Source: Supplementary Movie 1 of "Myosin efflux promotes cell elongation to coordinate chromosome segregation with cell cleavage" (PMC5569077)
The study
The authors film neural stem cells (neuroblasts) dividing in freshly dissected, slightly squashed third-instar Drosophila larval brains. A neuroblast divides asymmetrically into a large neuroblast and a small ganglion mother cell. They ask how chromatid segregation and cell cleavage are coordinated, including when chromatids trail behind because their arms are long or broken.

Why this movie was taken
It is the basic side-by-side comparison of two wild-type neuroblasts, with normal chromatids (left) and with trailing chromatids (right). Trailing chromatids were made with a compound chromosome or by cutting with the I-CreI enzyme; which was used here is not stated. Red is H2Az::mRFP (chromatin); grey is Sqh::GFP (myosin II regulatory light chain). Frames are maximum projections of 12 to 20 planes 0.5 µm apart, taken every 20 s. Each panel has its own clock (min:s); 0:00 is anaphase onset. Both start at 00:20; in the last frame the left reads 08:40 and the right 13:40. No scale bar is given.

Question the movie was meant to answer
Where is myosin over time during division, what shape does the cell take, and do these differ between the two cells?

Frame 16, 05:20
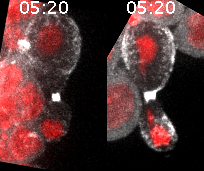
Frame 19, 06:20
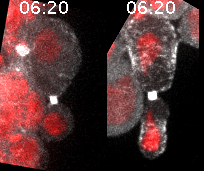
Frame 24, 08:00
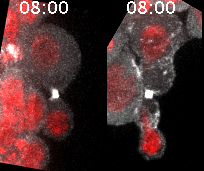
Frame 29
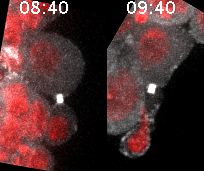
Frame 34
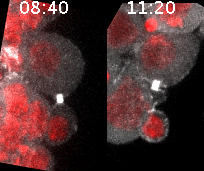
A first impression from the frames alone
Mirror-image squeezed zones travel toward the ring from both sides at overlapping times. Seen: in the large daughter the girdle and notch start near the tapered end of the chromatin (06:40 to 07:20) and move toward the ring until the ring-side lobe disappears (09:40). In the small daughter a waist forms between chromatin and bulge (06:20 to 07:20), and Sqh then coats the ring-side bulge (07:40 to 08:20). This is opposite in direction to the earlier spread of Sqh away from the ring. Inference: a returning cortical flow toward the ring, a travelling zone of Rho activity, or a front of myosin release moving from pole to ring. The near-simultaneous start in two almost separated cells suggests a shared clock or a common ring cue.

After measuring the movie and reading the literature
Myosin squeeze drifts back toward division ring
In the one filmed fly neural stem cell dividing with lagging chromosomes, the pinch in the large daughter slid back toward the division ring and the small daughter's pinch followed later; the authors' own figures already plot such drift without naming it.

The tests that would settle the cause (photobleaching, fast speckle tracking, a Rho sensor) cannot be run on this movie, and the claim of mirror-image travel came out against the measurement. What remains is a real but narrow observation in one cell.

When chromosome arms lag, this neuroblast squeezes at a wide ring, lets myosin spread over both daughters, clears the cortex beside the ring and gathers myosin into a girdle around each daughter. In the large daughter the girdle then moves back. Its notch waits near 40 px from the ring until 08:00, then passes 34, 30, 21, 19 and 17 px by 09:40, the last value weak. The myosin peak on that flank follows. The notch leaves the nucleus behind and moves in the image itself, so registration and cell shortening do not explain it. The control cell with normal chromatids forms no notch in eight frames tested.

The small daughter differs. Myosin refills its ring-side bulge at about 07:20-08:20 while polar signal falls, but its waist drifts slightly outward until 09:20 and lies nearer the ring only from 10:00. Girdling begins at overlapping times; waist travel is sequential, in 1 of 1 cell.

Among printed kymographs of other wild-type trailing-chromatid cells, one of two shows inward bands: Fig. 4e does, on both sides; Supplementary Fig. 6c does not clearly. Fig. 4e cuts both ways. It supports an inward phase, but its two daughters start almost together, which speaks against separate clocks as a rule.

My inferred explanation, at about 50%, is relaxation: each body rounds as cortical myosin is lost, and the pinched lobe drains. The paper links that loss to nuclear-envelope reassembly, and Fig. 2a shows enrichment lasting longer in the small daughter. The early ringward spread in the small daughter goes against simple relaxation and keeps a return flow alive at about 30%. Sliding and successive local assembly cannot be told apart.

The authors report the girdles and cite this movie for them. Their Fig. 2a arrowheads drift ringward, large daughter first, and Fig. 2d plots polar, lateral, then adjacent peaks. I found no sentence naming the direction, and Fig. 7 draws arrows converging on the ectopic rings. Figs 3 and 5 and most supplementary pages were not viewed as images. None of four other movies repeats it, although the pbl mutant lacks girdles as expected. The finding is largely plotted already; the wording and the order in one cell are all that is left.

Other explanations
1. Return cortical flow of myosin toward the ring, about 30%. For: oblique inward streaks on both sides in Fig. 4e; Sqh spreads ringward in the small daughter before its waist moves. Against: Supplementary Fig. 6c shows no clear band; no speckle was tracked. Needs photobleaching or fast imaging; not possible here.
2. Travelling Rho/Pebble zone or pole-to-ring release front, about 15%. For: polar signal falls as adjacent rises; girdles need Pebble. Against: small-daughter polar cortex still carries Sqh in frames 25-29. Needs a Rho sensor; not possible here.
3. Separate girdles or bleb necks appearing and vanishing, about 5% for the large daughter (it passes 40-34-30-21-19). For the small daughter it is not excluded: its waist jumps between frames 28 and 30 (35 to 27 px) with an unreliable frame 29.
4. Registration artefact: came out against for the large notch, which moves relative to ring, nucleus and image frame.
5. Shared clock or ring cue: not supported by this cell, where waist travel is sequential. However, in Fig. 4e the two daughters' lateral-ring bars and inward bands start nearly together, so 1 of 1 other readable cell speaks for near-synchrony. Overlapping onset alone needs no such cue, since both daughters receive myosin by the same outward spread.

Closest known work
PMC5569077 (opened; source): nearest known. Same cell, girdles, pseudo-furrows; ringward drift visible in Figs 2a, 2c, 2d and 4e. Left over: the direction in words, and the separate timing of the two waists in this one cell.
PMC10238489 (opened; same group): Pbl-B drives efflux and polar myosin; restates the lateral rings; no return movement in passages read.
Not opened, abstracts only: PMC5680339 (anaphase myosin flows that set up the furrow in neuroblasts, an earlier stage); PMC8641948 and PMC6524966 (flows of the polarity cycle); PMC5117871 (flow converging on the equator in C. elegans). These are leads, not tests.

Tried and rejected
The first kymograph was contaminated where the upper-right neighbour touches the large daughter; replaced by one dropping such rows, then by a notch finder over 9 settings. One script crashed. Large-daughter notch readings at frames 32-33, and a check's readings before frame 21, were not used (neighbour contact or shallow curvature). Registration drift and nucleus-ring shortening were tested and do not explain the large-daughter travel. Movie 5 gave no clear inward band. Five searches found no paper on inward return after efflux, but they match only titles and abstracts.

